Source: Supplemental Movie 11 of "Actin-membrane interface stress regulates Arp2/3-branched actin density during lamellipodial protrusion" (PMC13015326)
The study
The authors use cultured mouse fibroblasts with a fluorescently tagged Arp2/3 complex, which nucleates branched actin, and test how the substrate, cell signalling and mechanical conditions affect branched actin at the cell edge.

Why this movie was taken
It is the physical compression experiment, done without a myosin inhibitor. The cells cannot make their own fibronectin and sit on glass coated with poly-L-lysine, which attracts cells by charge rather than by binding integrins. A 1% agarose puck is slid over them and about 8 g of weight is put on top during a pause in imaging, stated as t = 5:00. Single panel, live confocal, grey: endogenous Arpc2-mScarlet (Arp2/3 complex). The printed clock runs from 00:00 to 68:00, read as min:s. Scale bar 10 µm.

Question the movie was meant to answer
Does compressing the cells from above change their shape or outline, or where Arp2/3 is found in them, and if so, when?

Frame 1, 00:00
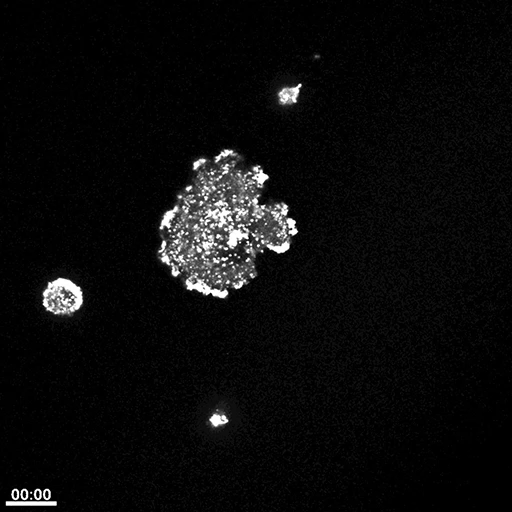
Fibroblasts push their edges outward with lamellipodia, where Arp2/3, switched on by the WAVE complex downstream of Rac, nucleates actin branches whose growing ends press on the membrane. Integrins gripping fibronectin normally feed that Rac signalling and couple the actin network to the substrate, while myosin II contracts the cell and opposes spreading. These cells have poly-L-lysine to hold them by charge but no fibronectin of their own, so integrin input should be weak and myosin is left active. The load from above will test whether mechanical confinement alone can flatten the cells and redistribute Arp2/3.

Before the weight, the central cell is only modestly spread, about 25–30 µm across, with a lobed outline and a deep cleft on one side. Its Arpc2 concentrates in short, separate patches along the margin, with weak stretches between them, so branched actin is assembling locally rather than in one continuous lamellipodium. The many puncta inside are probably Arp2/3 at endocytic sites and vesicles, and the larger central clump could be an endosome cluster or a ruffle. A neighbouring cell or fragment stays round, about 8 µm wide, with an Arpc2-rich rim; two smaller bodies are probably fragments or barely attached cells. One frame cannot show whether any edge is advancing.

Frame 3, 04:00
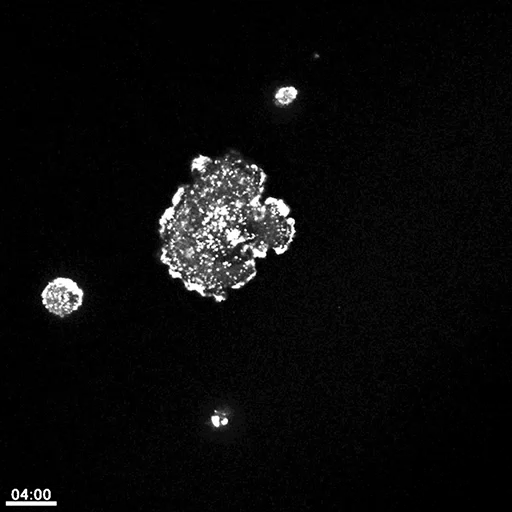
Before the load arrives, the central cell keeps rebuilding its branched actin edge without gaining ground: local protrusions start and fade, but its overall span hardly changes. Arpc2 has largely faded from the top of the cell and thinned at the upper shoulder beside the cleft. It has built up on the upper side of the side lobe and in a new bulge that partly fills the cleft, and it now lines more of the margin just below. Probably Rac and WAVE switch on in short-lived patches, and with weak integrin coupling, retrograde flow and myosin tension cancel most of the advance; neither flow nor tension is visible here.

The round neighbour keeps its size and Arpc2-rich rim, so having Arp2/3 at the edge is not enough to make it spread. The central clump stays in place, which favours a vesicle cluster over a brief ruffle. This patchy turnover is the baseline for judging compression.

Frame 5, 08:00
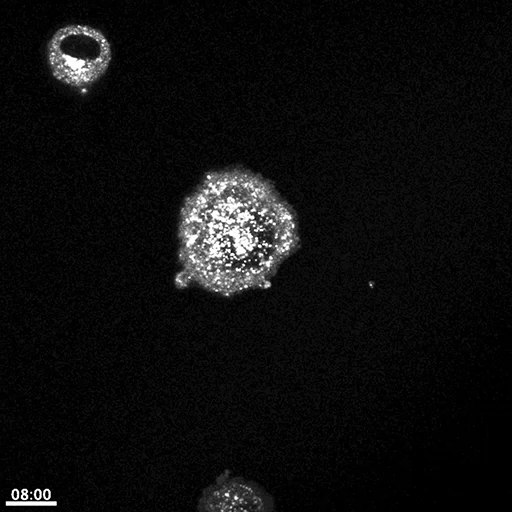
The central cell has stopped building branched actin at its edge and drawn into a compact, nearly round shape about 23–25 µm across, slightly smaller than before. Its marginal Arpc2 patches are gone, the cleft and side lobe have merged into a smoother outline, and Arpc2 now lies in interior puncta and a diffuse, presumably cytosolic pool. Small rounded bulges on the lower margin look like blebs. In other cells, squeezing can activate myosin II, so cortical contraction may be overriding Rac-driven protrusion, but handling shear or a shifted focal plane could also contribute. Squeezing has not yet widened the cell's footprint.

The earlier small neighbours are gone and two different cells have entered the field, so placing the puck probably swept weakly held cells along, or the field moved. The retained position, central clump and adjacent Arpc2-poor zone suggest that the central cell is the same one, without proving it. The upper newcomer also lacks an Arpc2-rich rim; its dark oval is probably a nucleus or vacuole.

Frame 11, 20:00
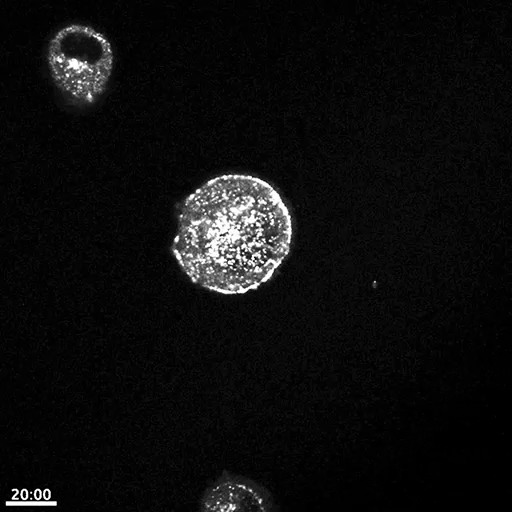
The central cell has restarted branched actin assembly at its edge, now as a thin, nearly continuous Arpc2 rim instead of the scattered patches it had before the load. The rim began along the lower right margin by about 12:00, then extended up that side and over the top, leaving weak stretches on the left. The blebs disappeared early as the outline became almost circular, so the loss of edge Arp2/3 noted at 08:00 was transient.

The cell still spans only about 24–25 µm and covers slightly less area than at 08:00, so recruitment has not produced net spreading. Confinement may promote Rac–WAVE activity around the perimeter with little integrin input, while contraction and membrane tension balance the actin push and round the outline. Recovery from handling or a settling focal plane could contribute, but the stepwise extension around the margin argues against focus alone.

The upper neighbour bulges modestly downward without building a rim. The lower neighbour, only partly in view, shows a beaded Arpc2 arc by 12:00, but a dim skirt of cytoplasm extends beyond it, so the arc does not mark its outermost edge. The response is not yet uniform among cells.

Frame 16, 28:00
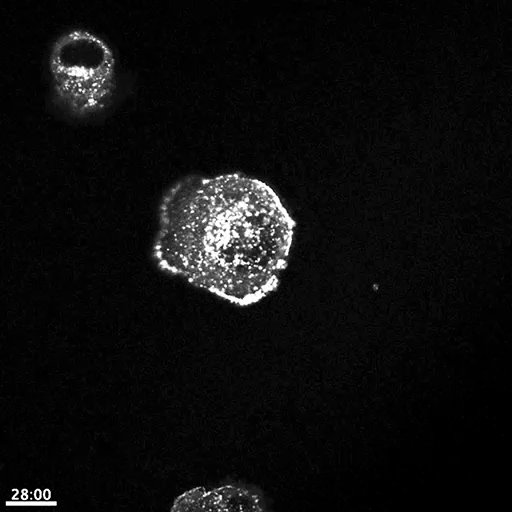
The central cell has broken its circular symmetry and begun to spread, so branched actin assembly now gains ground in places. By 24:00 it had pushed two lobes through the side where the Arpc2 rim was weakest. They have since merged into a broad protrusion, and the lower margin has advanced with a thicker Arpc2 band. The cell's span has grown from about 24–25 to 29–30 µm and its area by over 20%, slowly enough to fit assembly and gradual flattening rather than immediate squashing by the weight.

Arpc2 is strong at the protrusion's lower corner but faint and beaded along its upper front. That part may have begun where pressure pushed out a weakly supported cortex, with Arp2/3 arriving later, or it may lie partly out of focus. The opposite side barely advances despite its rim, so Arp2/3 recruitment alone does not set protrusion; local tension or traction probably matters too.

The lower neighbour, only partly in view, now shows a new lobe with a thin Arpc2 edge, and the upper neighbour puts out a very dim skirt to the side and below. Edge remodelling is therefore no longer confined to the central cell, and all three cells begin to extend within the same few minutes.

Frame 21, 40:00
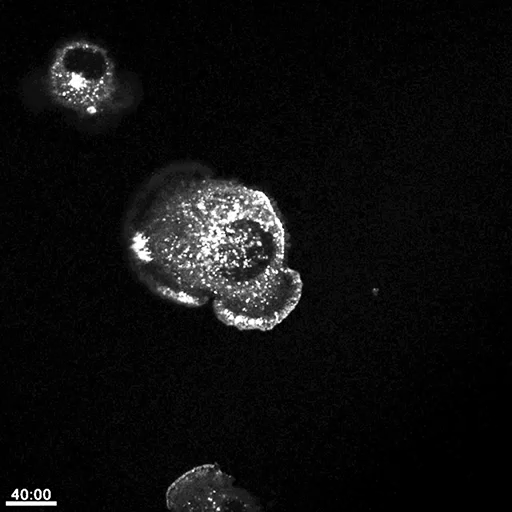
The central cell now spreads through separate branched actin fronts, widening from about 29–30 to 37–40 µm over 12 minutes while its area grows by about 40%. Its lower lobe advances about 5 µm, and along its underside the Arpc2 line becomes a band 2–3 µm deep, as expected if branches assemble at the membrane and the network lasts while flowing back: lamellipodium-like behaviour. The opposite front advances about 6 µm as a dim sheet with Arpc2 concentrated low on its edge. A streaky cluster just inside it appears only at the end, probably a ruffle or fold.

The Arpc2-poor zone is clearing into a round disc, which supports its being the nucleus. Puncta that overlay it become fewer, either because the cell flattens and brings the nucleus into the imaged plane or because that plane shifts. The flank beside it draws in about 1–2 µm despite keeping a rim, strengthening the view that tension or traction also decides which edges advance.

The lower neighbour extends its Arpc2-edged lobe about 4 µm, and the upper one's faint skirt widens. Such dim sheets probably lie partly outside the focal plane, so their Arp2/3 may be underestimated. Spreading long after loading fits a signalling and assembly response, although delayed recovery or slow flattening remains possible.

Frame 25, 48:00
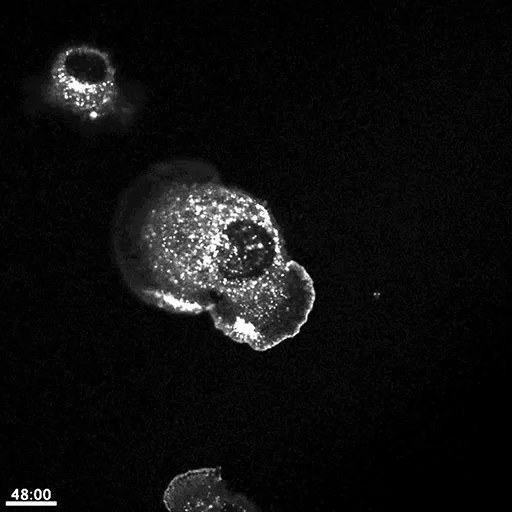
The central cell keeps spreading, from about 37–40 to 44 µm across, and now advances on a thin line of branched actin. Its lower lobe gains 3–4 µm, while the Arpc2 band, earlier 2–3 µm deep along the underside, narrows to roughly 1 µm or less along most of the front, leaving an Arpc2-poor zone behind. Arp2/3 probably now leaves the network soon after nucleating branches, so band depth does not predict advance. A dense cluster stays about where the old lobe edge lay as the membrane moves past it, probably a ruffle or leftover network.

On the opposite side, the streaky cluster breaks up and disappears, supporting a transient ruffle. The dim sheet there still advances about 2 µm. Parts of its border carry a faint Arpc2 line, several times weaker than the lower lobe's rim, so weak branched actin assembly may help push it, along with pressure-driven flow; some Arp2/3 may also lie outside the focal plane.

The nuclear flank loses rim continuity and draws in about 1 µm, so recruitment is becoming more polarized. The neighbours barely change: the lower one keeps its rim but stalls, so sustained load does not drive every cell outward equally.

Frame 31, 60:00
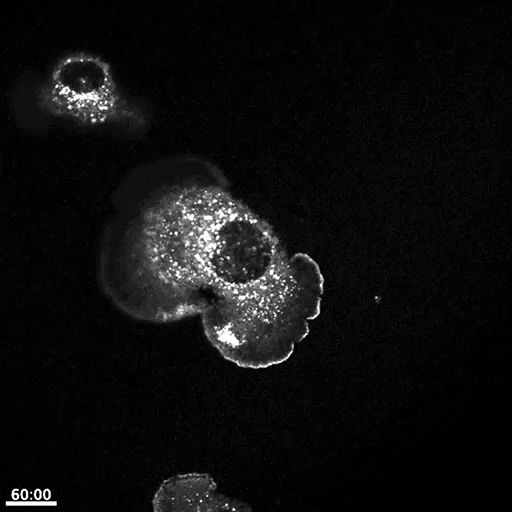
The central cell is still spreading, but somewhat more slowly, and its branched actin front now advances in scallops. Its lower lobe gains only about 2–3 µm in 12 minutes behind a thin Arpc2 rim. One notch appears by 56:00 and a second by 60:00, each roughly where the edge stood at 48:00, so the front seems to stall at these points while its neighbours move on. Local adhesion, membrane tension or a lapse in Rac–WAVE activity could hold it there.

The dense Arpc2 streak beside the cleft compacts and then largely fades, yet that margin does not collapse. The cluster inside the lower lobe disperses, then re-forms nearby, favouring a recurring ruffle over the leftover network suggested earlier.

The opposite sheet widens by 2–3 µm and its two ends diverge: the faint Arpc2 line becomes clearer on the part nearest the cleft, which advances most, but fades along much of the upper front, which still moves outward. Weak Arp2/3-driven assembly probably contributes to the first, and pressure or out-of-focus Arp2/3 to the second. The nuclear flank still does not advance; it draws in slightly further.

The upper neighbour's dim skirt widens slightly, and the lower neighbour reshapes its Arpc2-edged lobe, so spreading remains uneven among cells.

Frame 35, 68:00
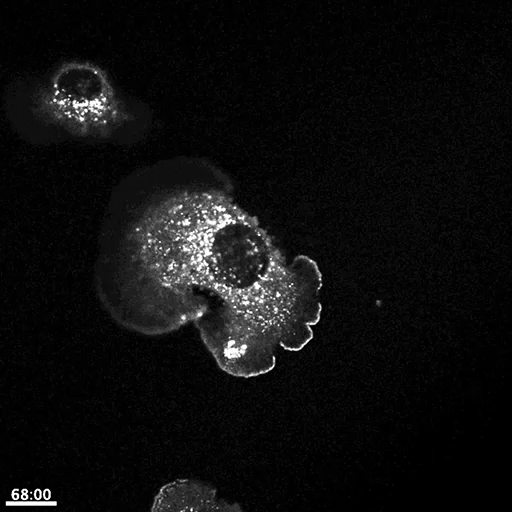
The central cell has nearly stopped gaining length and is instead splitting its branched actin front. In the lower lobe, Arpc2 still lines each scallop, but the main notch cuts in as the adjoining edge withdraws about 3 µm; the small scallop beside it advances 1–2 µm, and a new indentation appears farther up. Loss of actin support or adhesion, with contraction drawing membrane inward, could explain this pattern.

The opposite sheet advances about 2 µm on the side nearest the cleft, where a faint Arpc2 line now stands out, and 1 µm or less elsewhere, where little rim is visible. Arpc2 beside the cleft brightens, then shrinks to spots as the gap widens. The lower lobe's cluster persists and resolves into rounded granules, weakening my ruffle interpretation; vesicles or podosome-like structures are possible.

The upper neighbour's skirt broadens, while the lower one's rim becomes patchier. Redistribution after loading was therefore delayed and uneven: Arp2/3 recruitment in the central cell preceded net spreading. This agrees with confinement promoting protrusion, but load is not needed for it: in the same study, an unloaded cell listed as on poly-L-lysine (Supplement 7) more than doubles its area within an hour behind a thin, notched Arpc2 rim, whereas an unloaded vehicle-treated cell (Supplement 9) gains nothing in a similar time.

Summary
Arp2/3, probably activated by Rac and WAVE, nucleates branched actin that pushes the cell edge outward; adhesion, membrane tension and myosin contraction help decide whether that push gains ground. On poly-L-lysine without fibronectin, the central fibroblast first built short-lived Arpc2 patches around a lobed margin with little net advance (00:00–04:00). By 08:00, after the stated loading time, it was rounder, about 10% smaller in area and blebbing, with Arpc2 in puncta and a diffuse pool. A thin Arpc2 rim began by about 12:00 and was nearly continuous by 20:00, while the span stayed near 24–25 µm. Spreading started around 24:00–28:00 and the longest span reached about 44 µm by 48:00, through an Arpc2-lined lower lobe and a dim opposite sheet with a much weaker rim. The flank beside the nucleus drew in. From 56:00 to 68:00 the lower front split into scallops, and the span levelled off near 50 µm, with the area about 2.5 times its minimum. Both neighbours also began to extend by 24:00–28:00 but spread less.

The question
Partly. Outline and Arp2/3 location both change after loading, but in stages. At 08:00 the central cell is compact and has lost its edge Arpc2. A rim re-forms from 12:00 to 20:00, before net spreading (24:00–60:00) and scalloping (56:00–68:00). The load therefore did not simply squash the cell wide at once, and the order fits confinement promoting branched actin protrusion.

Cause is not settled. The first neighbours disappear across the pause, so handling or field movement intervened, and the central cell's identity is likely but unproven. This movie has no unloaded or puck-only control, cell height is unmeasured, and only one cell is fully followed. Unloaded cells in the same study differ: one listed as on poly-L-lysine (Supplement 7) spreads from about 650 to 1,550 µm² within an hour behind a thin, notched Arpc2 rim, much as this cell does, while a vehicle-treated one (Supplement 9) does not spread. Neither spreading nor scalloping by itself therefore reports compression; the transient rounding and loss of edge Arpc2 at 08:00 is closest in time to the load, but handling or focus could cause it too.

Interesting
1. One cell, two kinds of front (40:00–68:00). The lower lobe advances behind a strong Arpc2 line, while the opposite sheet widens with a line several times weaker, which clears from its upper front but strengthens nearest the cleft. The sheet could be driven by weak assembly, by pressure or by Arp2/3 outside the focal plane. The difference is clear; its cause is uncertain. Z-stacks with membrane and F-actin markers, plus Arp2/3 inhibition with CK-666, would separate these.

2. Pinned notches (56:00–68:00). The lower front becomes scalloped, and its first notches lie roughly where the edge stood at 48:00, even allowing for slow drift of the field. Local adhesion, Rac–WAVE gaps or contraction could hold them; I am confident of the pattern, not the mechanism. Imaging WAVE, myosin and paxillin, with and without a myosin inhibitor, would test this.

3. A narrowing Arpc2 band (40:00–48:00). The lower lobe's band shrinks from 2–3 µm to about 1 µm while advance continues. Over the same period the nucleus emerges as a clear Arpc2-poor disc, so the cell may be thinning or the focal plane shifting. Faster branch disassembly, slower retrograde flow or that focus change could explain the narrowing; my confidence is moderate. F-actin speckle imaging and Arpc2 photobleaching in several planes would distinguish them.

